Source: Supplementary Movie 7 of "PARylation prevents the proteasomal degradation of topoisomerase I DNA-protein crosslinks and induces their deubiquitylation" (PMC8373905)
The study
The authors use single-molecule fluorescence microscopy in live human osteosarcoma U2OS cells, together with biochemical assays, to study how crosslinks between DNA and topoisomerase I (TOP1, an enzyme that relieves DNA supercoils) are handled, and what protein modification and the proteasome have to do with it.

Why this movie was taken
It is one of a set filmed before treatment and after solvent or different drugs. Cells were transfected with TOP1-HaloTag and labelled with the Janelia Fluor 549 ligand, which binds the HaloTag covalently; orange spots report tagged TOP1. This movie is the combination of camptothecin (CPT, 100 µM, 2 h), a drug that targets TOP1 and induces TOP1-DNA crosslinks, with the proteasome inhibitor bortezomib (BTZ, 10 µM), given as pre-treatment. Single panel, inclined wide-field illumination, 100x objective; 500 frames of 167 x 167 pixels. Frame interval and scale are not stated, and no clock or scale bar is visible in the frames supplied.

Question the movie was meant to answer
How many TOP1 spots are visible, and how do they move from frame to frame, in a cell given CPT together with a proteasome inhibitor?

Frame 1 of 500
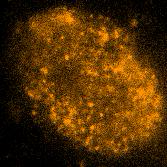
TOP1 relaxes the supercoils that build up ahead of polymerases by nicking one DNA strand, holding the cut end through a tyrosine bond, letting the helix swivel, then resealing it and leaving. From other work, camptothecin wedges into that nick and blocks resealing, so a normally fleeting intermediate becomes a lasting TOP1-DNA crosslink; the proteasome can degrade the trapped protein so that repair enzymes reach the break [PMC10290057]. Bortezomib should block that step. Spots that stay put would therefore report trapping by camptothecin, while protection from the proteasome should show mainly in how many TOP1 spots are left after 2 h.

The drugs are already on board. Tagged TOP1 fills an oval body, almost certainly the nucleus, with little signal outside it. The enzyme is abundant and uneven: it forms on the order of a hundred distinguishable spots, clearest along one flank, and crowded patches toward the opposite edge where individual molecules cannot be separated, partly through out-of-focus signal. The dimmer central zones may be nucleoli, which TOP1 is reported to leave under camptothecin, but no nucleolar marker confirms this.

Compact spots fit TOP1 held on chromatin long enough to register as a point, although a spot could also be several molecules. One frame cannot separate crosslinked from briefly bound enzyme; persistence in place over the coming frames will be the test.

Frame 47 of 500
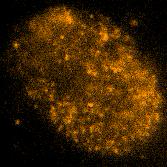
Much of the spot-forming TOP1 is staying where it was, as expected of enzyme anchored to chromatin. Several nuclear spots, including two in the upper half and one in the lower central region, hold their positions through frame 47, and the larger patches keep their places while their internal detail flickers. This fits TOP1 trapped by camptothecin, but without a frame interval or an untreated cell here, it does not prove a crosslink, and staying put says nothing by itself about the proteasome.

Some TOP1 is lost: one spot beside the dim central zone drops out at about frames 17 to 24, and the nucleus as a whole dims by about a fifth. Photobleaching probably explains much of this, although release or movement out of focus could also remove a spot.

Outside the nucleus, by contrast, one bright spot shifts back and forth over several of its own widths, and a second, faint from about frame 27, brightens at about frame 37 beside the upper-left nuclear margin and also wanders. A third, beyond the upper-right margin, is steady from frame 1. Their identity is uncertain; dye or tagged protein in vesicles is possible. The movement of the first two, beside a steady nucleus, shows that the movie can register movement when it occurs.

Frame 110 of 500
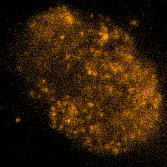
Much of the clustered TOP1 is still held in place, so its anchorage now spans at least 110 frames. The upper-nuclear spot and the two brightest patches along the upper flank keep their positions, and the lower central spot stays put but loses about a quarter of its signal at about frame 109. A second upper spot, above the large dim zone, also stays in place and dims slightly at about the same time. Fading in place without sideways drift fits dye bleaching on immobile enzyme better than TOP1 moving along chromatin, though a small focus shift, or release and rapid diffusion away, would also look like fading.

The whole nuclear signal thins by about a fifth between frames 47 and 110, in crowded and sparse regions alike, probably through bleaching of mobile, bound and out-of-focus TOP1; this is no evidence of degradation. The central dim zone remains unfilled, so TOP1 is not visibly redistributing there.

Outside the nucleus, the jittering spot drops out after frame 51. Spots then appear nearby at frames 91 to 100 and 105 to 117, and others pass briefly farther away at about 67 to 78 and 83 to 86. They behave as freely moving particles rather than chromatin-bound enzyme, and whether the first one returned cannot be known.

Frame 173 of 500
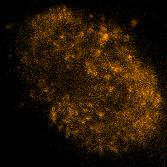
Anchored TOP1 keeps dwindling in place rather than moving. One of the two brightest upper-flank patches fades gradually from frame 110 and no longer stands out by 173, while its neighbour stays bright at the same position. The slow decline suggests several tagged molecules bleaching or leaving at different times, since a single dye normally goes dark in one step. The neighbour's persistence argues against wholesale release of TOP1 or a general focus shift.

Other sites stand out better only because the diffuse signal around them thins. A lower spot in the lower central region and another on the upper-right flank look sharper from about 121, but each carries roughly the same local signal as at the start, so its TOP1 was there all along and no new binding is needed.

Several spots near the lower edge weaken without visible sideways travel, some to about half or less. Outside the nucleus, the jittering particle is gone after about frame 121, while the steady one beyond the upper-right margin remains.

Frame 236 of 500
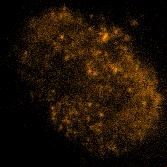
TOP1 at the most durable sites remains anchored, while other sites lose signal one at a time, often in a single drop. The bright upper-flank cluster, the two central patches and the lower central spots keep their positions through frame 236. The upper-nuclear spot also stays in place and brightens for a while, peaking at about frame 220, before settling back; a second molecule arriving or coming into focus, or dye fluctuation, could each do this. This fits drug-trapped enzyme, though this movie cannot show what removal would look like with an active proteasome.

Elsewhere TOP1 sites dim without vanishing. A site on the lower-left flank loses about a third of its signal at about frame 183, and the upper-right flank spot loses about 40% at about frame 228. Beside the small dim zone in the right half, one spot declines to about half between about 195 and 240, while the other peaks briefly at about 194 and returns to its earlier level. These staggered partial losses, without sideways travel, suggest individual molecules bleaching or leaving from sites that hold more than one, rather than coordinated clearance.

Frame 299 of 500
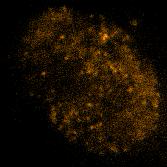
TOP1 at the strongest sites is still anchored, now for nearly 300 frames, while parts of the visible pool switch off. The upper-flank cluster and the upper-nuclear spot have not moved. The right central patch loses more than half of its local signal abruptly, at about frame 273, and keeps the rest in the same place, while the left central patch holds steady. One sharp drop suggests one or a few dyes going dark together, or a molecule leaving, rather than slow erosion of a large cluster.

The lower of the two lower central spots drops at about frame 260 and again before 299, leaving about two fifths of its signal with no visible sideways travel. Bleaching or release could each do this; bortezomib makes proteasomal removal less likely, but the movie cannot exclude it. Its neighbour just above is still visible at 299.

The spot beside the right side of the small dim zone is present throughout at about the same strength, so its changes from frame to frame are not new binding. At the left margin of the large dim zone, however, a spot appears abruptly at about frame 297 where the signal had been at background for some 240 frames, as expected if a molecule of TOP1 stops there or comes into focus.

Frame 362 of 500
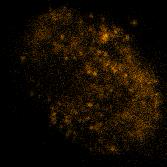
TOP1 at the strongest sites stays anchored past 360 frames, while one site shows how briefly other enzyme can appear. The upper-flank cluster remains bright in place and the upper-nuclear spot keeps its position, its strength varying without any lasting loss. Both lower central spots stay at their positions, the lower one now the weaker. Blinking or noise on immobile enzyme explains such variation better than repeated unbinding and exact rebinding.

The spot at the left margin of the large dim zone lasts only from about frame 297 to 308 and does not drift before it goes, so this TOP1 was probably held for about 12 frames and then released, bleached or left the focal plane. The spot beside the right side of the small dim zone loses nearly half its signal in one step at about frame 301 and keeps the rest; that abrupt loss fits one or a few dyes bleaching, or release.

Both central patches hold steady through 362, the right one at its reduced level, so TOP1 remains held in each as the background thins.

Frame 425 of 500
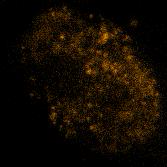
Anchored TOP1 has now kept its strongest sites past 420 frames, and no site visibly moves or spreads. The upper-nuclear spot is compact and, if anything, brighter by 425, and both central patches hold their places. The upper-flank cluster stays in place too, but loses about a quarter of its signal in one step at about frame 385, so part of its TOP1 bleaches or leaves while the rest remains. Both lower central spots are still present.

Weaker sites go dark abruptly and at different times: a spot near the lower edge at about frame 371, one beside the left side of the small dim zone at about 384, one at the nucleus's left margin at about 389, and the second upper spot, above the large dim zone, at about 406 after a long decline. Such single drops to background fit the last dye at each site bleaching; release or movement out of focus could also explain each loss.

The large dim zone stays unfilled, so visible TOP1 is not re-entering it. Persistence fits drug-trapped TOP1, but bleaching limits how long any site can be followed, so these are minimum residence times.

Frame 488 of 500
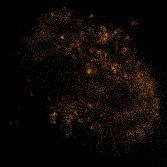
Anchored TOP1 at the strongest sites nears the end of the record in the positions it held at the start. The upper-nuclear spot stays compact and as bright as before through frame 488, although the diffuse pool around it keeps thinning. The upper-flank cluster also holds its place but loses about a third of its remaining signal in one step at about frame 471. The left central patch is weaker from about 445 to 478, then recovers at the same site; blinking or a small focus change on immobile enzyme explains that more simply than unbinding and exact rebinding, though another TOP1 arriving there cannot be excluded.

Visible TOP1 still declines unevenly. The upper-right flank spot goes dark abruptly at about frame 453. The right central patch keeps its shape and fades only slightly, and both lower central spots remain weak but present, at similar strength. The diffuse nuclear pool loses roughly a third of its signal, probably mostly through bleaching.

The strongest sites show almost no movement, consistent with crosslinked TOP1. Staying put reports the trapping; whether bortezomib preserved more of the enzyme has to be judged from spot numbers against camptothecin alone.

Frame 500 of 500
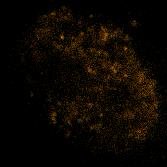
TOP1 does not visibly redistribute in these last 12 frames. The upper-nuclear spot keeps its position in every view, and the upper-flank cluster holds its place while its internal detail flickers, so the most durable TOP1 stays anchored to the end.

The central patches show how much a site can vary without any change in binding. The right one looks blurred at 492 and distinct again by 494, but its signal stays within its usual frame-to-frame scatter, so no loss and return of TOP1 need be inferred. The left one is compact through 496, then weaker at 498 and 500; bleaching or release could explain this, but so could another dip, and the movie ends before it can be resolved. A point on the upper-right flank looks sharp at 500, but a weak signal already sits there in the preceding frames, so it is not evidence of new binding.

Single frames therefore say little about whether a weak site is occupied; only changes that last many frames count. The stable sites remain consistent with persistent drug-trapped TOP1, though neither crosslinking nor bortezomib's contribution is shown by this movie alone.

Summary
TOP1 nicks one DNA strand, stays covalently attached while the helix swivels, then reseals the cut and leaves. From other work, camptothecin blocks resealing, which traps the enzyme on DNA, and the proteasome helps remove the trapped protein [PMC10290057]; bortezomib should prevent that. No frame interval is given, so times are frame numbers.

At frame 1, tagged TOP1 fills the probable nucleus as spots, dense patches and a diffuse pool. The most durable sites then stay in place: an upper-nuclear spot and an upper-flank cluster are visible at 1, 110, 299, 425 and 500, as is a patch on the lower-left flank. A second bright upper-flank patch fades gradually between 110 and 173. Many other sites lose signal in abrupt steps without sideways travel: the right central patch at about 273, a site near the lower edge at 371, the second upper spot at 406, the upper-right flank spot at 453. The upper-flank cluster itself drops at about 385 and 471. The nuclear signal falls by roughly four fifths overall, probably mainly through bleaching. Visible TOP1 does not refill the large dim zone.

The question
The movie answers this partly. Averaging a few frames to suppress noise, roughly 95 to 155 TOP1 sites can be distinguished at the start and 25 to 90 at the end, depending on how much contrast is required; crowding hides more. That decline cannot be read as clearance, because bleaching also lowers the count.

Movement is clearer. The nucleus does not drift, and persistent spots shift by only a fraction of their own width. Of the 40 brightest starting sites, about four fifths are still occupied after 100 frames and more than half after 475. In the companion movies, camptothecin alone gives about 70% after 100 frames, but solvent, untreated and bortezomib-only cells only 35 to 45%, and almost none by the end. Bleaching does not explain the untreated cell's turnover, since it loses only about a fifth of its signal in those 100 frames. Holding in place thus goes with camptothecin, as expected of trapping, and not with bortezomib alone; it does not prove covalent crosslinking.

The camptothecin-only cell starts with roughly half as many spots or fewer (about 45 to 65). That fits bortezomib sparing trapped TOP1, but these are single cells, and expression, labelling and nuclear area differ. A later study using the same kind of assay found that bortezomib partly restored TOP1 number without changing its reduced mobility under a camptothecin-class drug [PMC10290057]. Molecules diffusing quickly would blur into the background, so they are not tracked here.

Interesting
1. TOP1 sites lose signal in two ways: a broad upper-flank patch fades gradually by 173, while many spots drop in one or two steps. Several enzymes may be trapped at one locus in the first case, perhaps where transcription is heavy, and one or a few in the second. The numbers are plausible; the cause is a guess. Calibrating the step size of a single dye and co-imaging RNA polymerase II would test it.

2. TOP1 stays sparse in the large dim zone from 1 to 500, apart from one spot held at its margin for about 12 frames (297 to 308). The zone may be a nucleolus that lost TOP1 under camptothecin, but filming began after treatment. Confidence is moderate. A nucleolar marker, filmed in the same cell before and after the drug, would test it.

3. A spot outside the nucleus, beyond the upper-right margin, is steady from 1 to 500, while several others jitter or pass by, most often in the first 130 frames. They could be vesicles, protein aggregates favoured by bortezomib, or stray dye. Confidence in any identity is low. Ligand-only controls, lysosome and aggregate markers, and cells without bortezomib would separate these.

